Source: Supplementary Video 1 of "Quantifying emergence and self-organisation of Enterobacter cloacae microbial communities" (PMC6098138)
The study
The authors film bacteria in dishes of semi-solid medium and develop mathematical measures of how the spatial arrangement of the population changes, using whole-plate images rather than tracks of single cells. The strain is an environmental isolate whose 16S rRNA is closest to Enterobacter cloacae.

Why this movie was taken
It is the time-lapse of one of four replicate plates (labelled Experiment 1). A 94 mm Petri dish holds a layer about 1.3 mm thick of 0.26% agar in minimal medium with glucose, succinate and amino acids. About 10^6 cells (10 µL) were placed in the centre, and the sealed dish was kept at 25 °C. An LED panel lights the plate from above and a camera images it from below. There is no fluorescent marker: darker pixels mean more cells blocking the light, brighter pixels fewer cells. Single panel, whole dish, no scale bar. The printed clock runs from 0.00 to 91.17 h; the paper states one image every 10 min, but the clock and frame count suggest about 12 min. How clock zero relates to inoculation is not stated.

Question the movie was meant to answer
How does the distribution of bacteria across the plate change with time, and where and when do changes occur?

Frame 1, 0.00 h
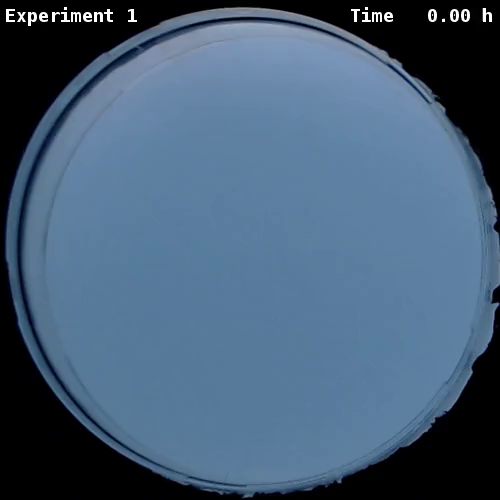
The system is a population of *Enterobacter cloacae*-like bacteria in a thin layer of very soft agar, whose water-filled pores let flagellated cells swim through the gel rather than only pile up on it. Enterobacter species typically carry flagella around the cell body, and in the related *E. coli* chemoreceptors bias runs and tumbles toward amino acids, sugars and oxygen. Cells that eat these attractants create their own gradients, so a growing inoculum can send out travelling bands of cells. In *E. coli* and *Salmonella*, cells grown on substrates such as succinate can also excrete aspartate and gather into spots or rings; whether this isolate does so is open. The movie probes how growth, swimming and signalling together redistribute cells across the dish, read only as light blocked by cells.

At clock zero the population is too sparse to register. The agar is evenly translucent from centre to wall, with no dark inoculum spot or ring; the dark arcs at the margin belong to the dish and gel edge. About a million cells in a 10 µL drop, spread through the gel, would probably block too little light to see. They may be adapting to the medium or already dividing and swimming; this frame cannot tell which. Nutrients are presumably still nearly uniform, so there is little gradient to follow yet.

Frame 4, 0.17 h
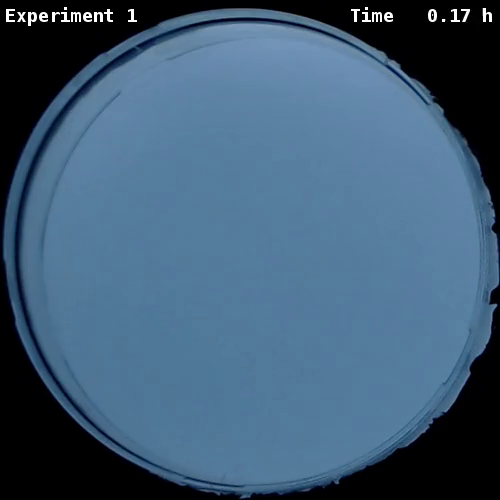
The bacteria have not visibly changed their distribution: the agar stays evenly translucent, with no dark spot or ring at the centre. The plate as a whole shifts slightly in tone, but the cell-free rim shifts too, so this reflects lighting or camera settings rather than growth.

That fits the timescale. Relatives such as *E. coli* probably need about an hour or more to double at 25 °C in a medium like this, so ten minutes would add few cells. Swimming through the pores of soft agar, where cells are repeatedly trapped and must tumble free, would carry them perhaps a millimetre or so, which only dilutes an inoculum already too sparse to see. The cells have probably barely dented the local amino acids and oxygen, so they would not yet have made a gradient steep enough to drive a band outward. Whether they are lagging, dividing or swimming remains hidden.

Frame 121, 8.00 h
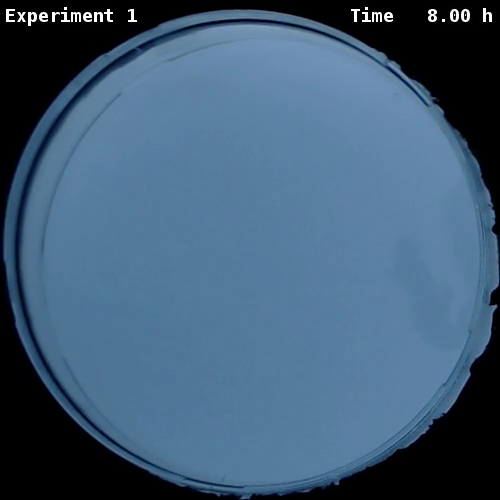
The bacteria are probably still multiplying and dispersing below visible density: the inoculation site shows no clear spot or ring, and most of the gel is as even as at the start. The one conspicuous change lies away from the inoculum. After about 5 h a shaded, curved patch develops near one wall; it is roughly 1 cm long by 6.5 h and about twice that by 8 h, bending further inward, with fainter shading at the adjacent wall.

This patch is more likely condensation or a liquid film than cells. It starts at the wall with abrupt edges and even shading, no band crosses the gel between it and the inoculum, and spreading several millimetres per hour far outpaces growth in place. Fast chemotactic swimming, or sparse cells gathering along the patch, could in principle match the speed, but neither explains why cells would become visible there before the site where about a million were placed. The first redistribution of the population is therefore still hidden.

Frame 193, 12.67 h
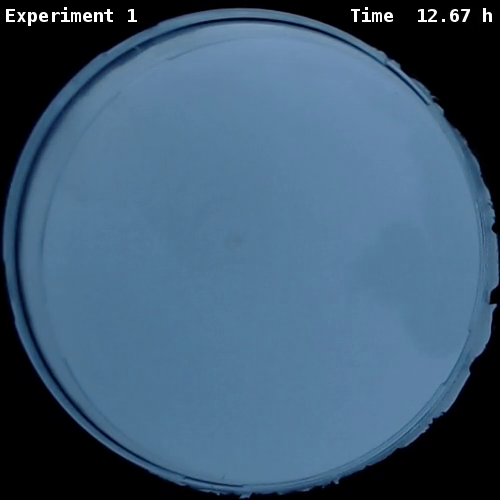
The bacteria become dense enough to block light, and they do so along a broad tongue as well as at the inoculation site. The central spot emerges between about 8.5 and 10 h. Over the same hours the gel between it and one wall darkens, most strongly beside that wall, and by 12.67 h a faint tongue crossed by curved streaks joins the two. It darkens along its whole length at about the same time rather than growing out from the spot, so cells were probably spread there early, most simply by inoculum liquid running across the agar, and then multiplied in place. If cells doubled every hour or so they would have increased several hundredfold or more, which could explain the delay. Cells held in the agar pores, or gathering toward attractants they excrete, could add to the darkening. No distinct band has formed yet.

The patch near the opposite wall keeps enlarging inward by several millimetres. Its sharp outline, even shading and lack of connection to the inoculum or tongue continue to favour condensation over cells.

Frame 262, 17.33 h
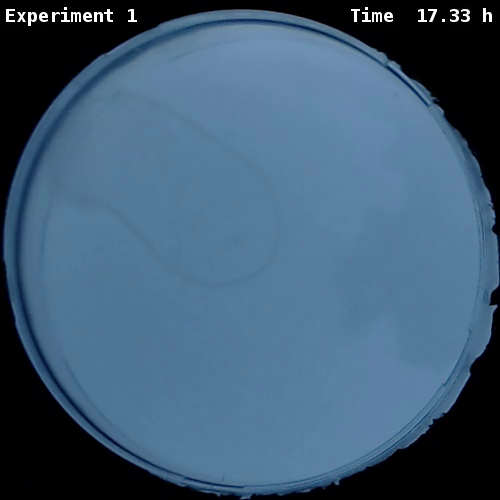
The bacteria have organised into a dense band, the first clear travelling structure. From about 15.5 h it emerges faintly along the edge of the tongue, then sharpens by 17.33 h into a thin line enclosing the tongue from the inoculation site to the wall. In wild *E. cloacae* isolates on similar soft agar, a band also coalesces some 12 to 18 h after inoculation (PMC6448878). Such bands are thought to form when cells deplete an attractant, such as an amino acid, and swim up the gradient they create. That is the likely process here: the rounded end moves outward by a few millimetres between about 15.7 and 17.33 h, too fast for growth in place.

The tongue's interior near the inoculum loses about half its darkening as the band appears, and the central spot pales by about a third, so many cells have probably left for the edge, with slower cells staying behind. The lopsided, near-simultaneous outline follows territory already darkened hours earlier, as expected if inoculum liquid had run to the wall.

The opposite patch spreads and blurs without such a band, further supporting condensation.

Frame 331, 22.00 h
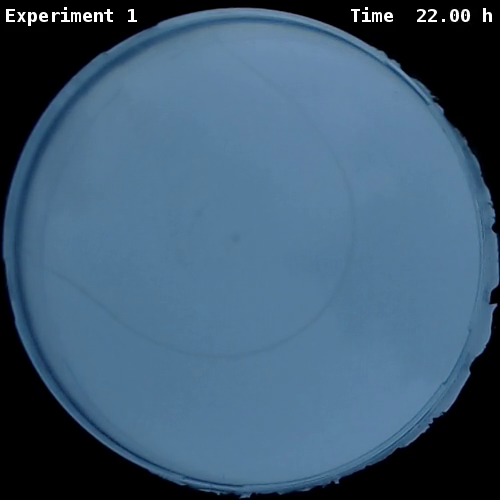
The bacteria are now travelling outward as a sustained chemotactic front. The band advances about 14 to 15 mm at its rounded end in 4.7 h, quickening from about 2.8 mm/h in the first hours to about 3.4 mm/h near 22 h, and its flanks move about as fast. This lies within the 2 to 5 mm/h of wild *E. cloacae* isolates in similar agar (PMC6448878), and suggests that each stretch of band makes its own attractant gradient by consuming what lies ahead, with growth replacing cells left behind. Bends in the flanks straighten and the tongue becomes rounder. In *E. coli*, chemotaxis itself smooths a front, because cells bulging ahead meet more attractant, saturate their receptors and respond more weakly (PMC8903832); the same may happen here, so memory of the lopsided start fades.

The two ends of the band slide apart along the nearby wall. Behind it the agar is pale apart from curved streaks and mottling in the old tongue, so most trailing cells are sparse or evenly spread. The central spot becomes more compact and distinct, probably through growth or gathering of cells that stayed behind; these frames cannot separate the two.

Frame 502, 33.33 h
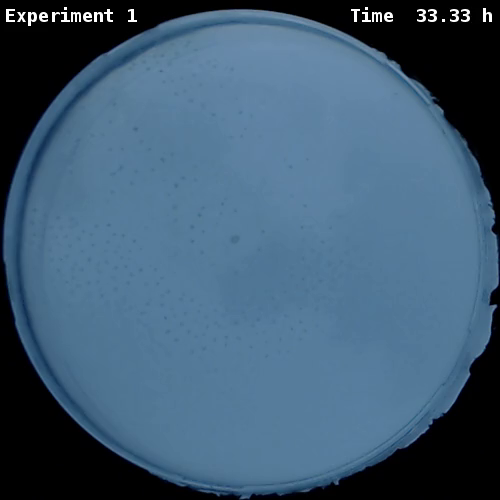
The population switches from spreading to clustering. The front, now at about 3.5 to 4 mm/h, crosses the shaded patch without bending, as expected if that patch is not cells, and fades near the far wall by about 28 h. Behind it, separate cell clusters darken in place. A few appear by 25.7 to 27.7 h between the inoculum and the nearby wall, several along the curved streaks already present in the tongue. About 25 are visible by 30 h and well over a hundred by 33.3 h, typically 2 mm from their nearest neighbour.

The clusters largely fill the territory the band enclosed by about 22 h, leaving later-colonised gel clear, so clustering probably depends on how long cells have occupied and depleted each place. In *E. coli*, excreted aspartate can draw cells into such spots, and depletion between neighbours could set their spacing. Trapped microcolonies could also darken, but regular spacing and rapid ordered onset favour gathering. In another *E. cloacae* study, aggregates consisted mostly of cells that had stopped swimming, exchanging members with swimmers around them (PMC8759663).

The darkest clusters at 33 h lie along the old tongue, where they had a head start. The central spot more than doubles in contrast but barely widens.

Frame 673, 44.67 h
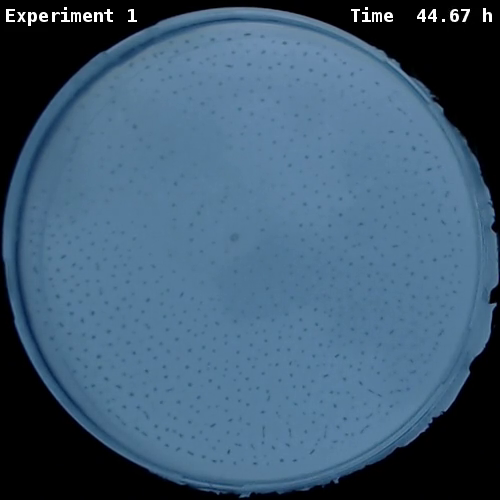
The bacteria carry clustering across nearly the whole plate, as a second wave following the first. From the territory occupied at 33.33 h, new clusters appear progressively outward, reaching the far margin by about 41 to 43 h, and some 700 are now visible. Over most of the plate clusters appear about 12 to 16 h after the front passed, and the far wall, reached at about 27 to 28 h, fits with 14 to 15 h; one sector lags by up to 18 h. This roughly similar delay supports a local clock: cells probably gather once density, depletion and excreted attractant cross a threshold, rather than when a signal races from the centre.

Many newer clusters become darker than the oldest ones along the tongue, which hold their strength but gain little, so those older aggregates may have reached a balance between cells joining and leaving. Clusters are typically 2 mm from their nearest neighbour. Toward the far margin, cells first gather into faint lines and short streaks, and some longer lines break into rows of separate spots by 44.67 h, as expected if neighbouring attractant peaks compete for cells along a ridge. Clusters form inside the shaded patches too, consistent with condensation there.

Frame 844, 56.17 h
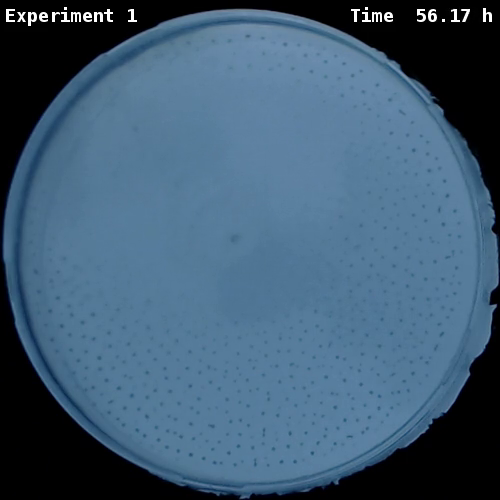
The bacterial clusters are now dissolving in a third wave that roughly retraces the order in which they formed. The oldest clusters, along the tongue and around the inoculum, fade first, mostly between about 46 and 50 h. That sector is nearly clear by about 50 to 52 h, and the clearing then spreads past the centre, leaving clusters mainly toward the far margins by 56.17 h. This order suggests each cluster has a limited lifetime, about 20 h, probably because its cells run short of substrate or oxygen and stop excreting attractant. Clusters fade where they stand, so their cells probably disperse below visible density; lysis or lost optical density cannot be excluded.

In the still-clustered gel, most streaks about 2 mm long contract into one compact spot, and a minority split into two or more, favouring cells gathering at attractant peaks along elongated aggregates. Nearly all other clusters stay within half a millimetre of where they formed; only a few close pairs, little over 1 mm apart at first, draw together or touch. In another *E. cloacae* study, aggregates wandered further and about a third merged (PMC8759663), so spacing here is unusually fixed. The central spot blurs but outlasts its neighbours, perhaps because it retains trapped or poorly motile inoculum cells.

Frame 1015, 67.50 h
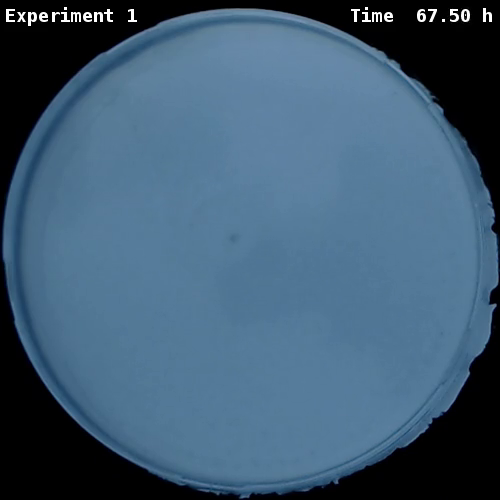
The bacteria complete the dissolution wave, and the plate returns to a nearly uniform population. The remaining clusters fade in order toward the far margins, at roughly 3 mm/h. Most interior ones are gone by about 61.7 h, a faint fringe persists at 63.7 h, and fewer than about 20 of some 700 remain by 65.7 h. This pace resembles that of the original front, and clusters at both the old tongue and the far margin lasted roughly 20 to 24 h. That supports a local programme of gathering, depletion and dispersal, set off by the front's arrival.

Clusters fade over several hours without shifting. In the last few hours they turn from compact spots into broader, fainter smudges, roughly the reverse of their formation, so cells probably swim or diffuse apart once the attractant gradient collapses. Lysis alone would be expected to dim a cluster without spreading it, but some cell loss remains possible, because thinly dispersed and lost cells look alike here. No second generation of clusters forms, suggesting that fuel or oxygen for signalling is spent.

The central spot persists and looks compact, consistent with trapped or non-motile cells. The shaded patches outlast every cluster, further favouring condensation.

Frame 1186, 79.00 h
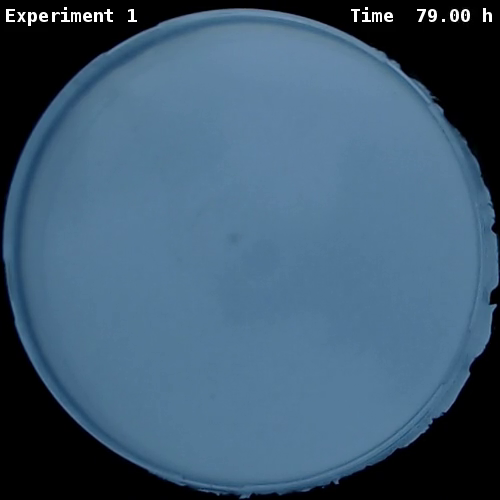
The bacteria stay in the dispersed state: over 11.5 h no new front or wave of clustering crosses the plate, and the gel remains almost even. The few very faint specks left at 67.5 h largely blend into the background. This supports a one-time sequence of spreading, gathering and dispersal rather than an oscillation, probably because the cells have used up the substrate or oxygen that powered growth, swimming and attractant excretion. They may now be in stationary phase, still swimming without a gradient to follow, or dying; an even plate cannot separate these.

The central spot stays in place and changes little in size or contrast, so the cells there are not visibly growing or spreading quickly. That still fits trapped or poorly motile cells, or their remains. The broad shaded patches keep their outlines without forming bands or clusters, as condensation would. A rounded area beside the spot, near the optical centre, comes and goes in sharpness inside a pale halo, so it is probably a camera reflection rather than a colony.

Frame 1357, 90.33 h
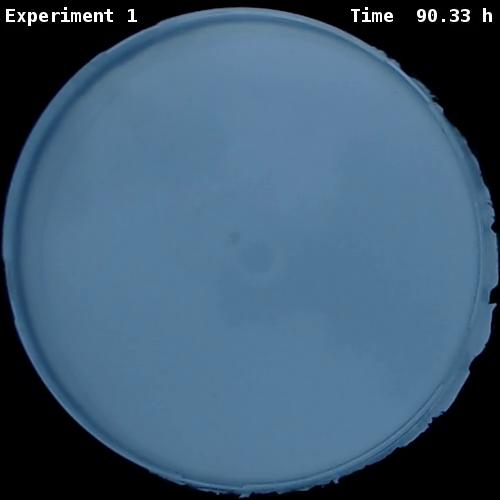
The bacteria remain dispersed to nearly the end of the recording. Over another 11 h no front, cluster or clearing wave appears, and the gel stays even apart from the broad shaded patches. The quiet period since about 66 h now exceeds the 20 to 24 h lifetime of a cluster, and is well beyond the 12 to 16 h lag between front and clustering seen over most of the plate. A second round on the same schedule should therefore have shown itself, which strengthens the case for a one-time programme that probably ended when substrate or oxygen ran out. Whether the cells are starved but alive, still swimming, or lysing stays hidden.

The inoculum spot keeps its place, as expected for trapped cells or their remains that neither grow nor disperse quickly. Its contrast slips by about a fifth, mostly after 85 h; slow loss of cells could do this, but so could the rounded reflection beside it, which sharpens over the same hours.

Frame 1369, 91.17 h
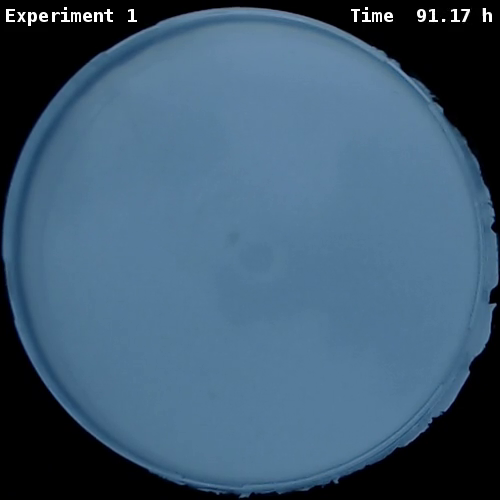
The bacteria end the recording dispersed, with no visible redistribution in the last 50 minutes. At its earlier speed of about 3 mm/h, a front would have moved 2 to 3 mm in this time, yet no band, cluster or clearing edge appears, and the inoculum spot keeps its place and size. The slight tonal changes in the broad shaded patches are no larger than the flicker between images.

The even plate resembles the one at clock zero but is probably a very different state: a sparse inoculum in fresh medium then, a grown and nutrient-depleted population now. Even spacing hides cell number, so whether these cells are starved, swimming or lysed would need viable counts or microscopy. Adding fresh substrate or oxygen could test whether depletion is what stopped clustering. Without such tests, the movie supports a single sequence of spreading, gathering and dispersal, but does not establish its cause.

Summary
The bacteria form a swimming population in soft agar, where growth, nutrient depletion and probably secreted attractants redistribute cells. They are too sparse to see at first; from about 8.5 to 10 h the inoculum spot and a broad tongue reaching one wall darken together. From about 15.5 h, cells form a dense band around this tongue, whose interior pales. The band moves outward, quickening from about 2.8 to nearly 4 mm/h, as expected for chemotaxis up a gradient the cells create by feeding, and fades near the far wall by about 28 h. Behind it, cells gather into clusters, a few by 25.7 to 27.7 h, well over a hundred by 33.3 h and some 700 by 44.67 h, reaching the far margin by 41 to 43 h. In *E. coli*, excreted aspartate can drive such gathering; the signal here is unknown. Clusters then broaden and fade roughly in the order they formed, and almost none remain by 65.7 h. The plate stays nearly even until 91.17 h, apart from the slowly paling inoculum spot and shading that is probably optical or condensation.

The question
The movie answers this partly: it clearly shows when and where visible structures change, but not the full cell distribution. The population goes from unreadable (0.00 to 8.00 h) to a central spot and tongue (12.67 h), an expanding band (17.33 and 22.00 h), clusters in the earlier-colonised gel (33.33 h), clusters almost plate-wide (44.67 h), clearing from the old tongue outward (56.17 h) and near-uniformity (67.50 to 91.17 h). Change therefore sweeps from the tongue and inoculum toward the far margin three times. The three replicate plates show the same sequence, with cluster numbers peaking at about 40 to 48 h and nearly all clusters gone by about 66 to 68 h. Sparse or evenly spread cells, and cell death, cannot be read, and shaded patches could bias whole-plate measures.

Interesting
1. Clusters follow the front by about 12 to 16 h over most of the plate, up to 18 h in one sector, and last 20 to 24 h at both the tongue and the far margin. This could mean that the front's arrival starts a local programme of depletion and signalling. Confidence is moderate. Inoculating several points at staggered times, or measuring local substrates, oxygen and aspartate, would test it.

2. The first band encloses a tongue rather than a circle, the tongue is visible hours before the band, and all four plates have one pointing to the same side of the image. An inoculum run, perhaps on a slight tilt or from shared handling, is the likely cause. The tongue's clusters start first but end up no darker than later ones, so the run seems to set timing more than cluster size. Confidence is moderate to high for the run, low for its effect on clusters. Levelled plates and deliberately streaked inocula of known density would test both.

3. Streaks about 2 mm long toward the far margin mostly contract into one spot, while a minority split into two or more, and nearly all clusters otherwise stay within half a millimetre. Cells may first gather along ridges, then condense toward attractant peaks. Aggregates in another *E. cloacae* study wandered and merged far more (PMC8759663). Confidence is moderate for the contraction and splitting, low for the mechanism. Single-cell tracking in streaks, and comparison with a chemoreceptor mutant, would test this.

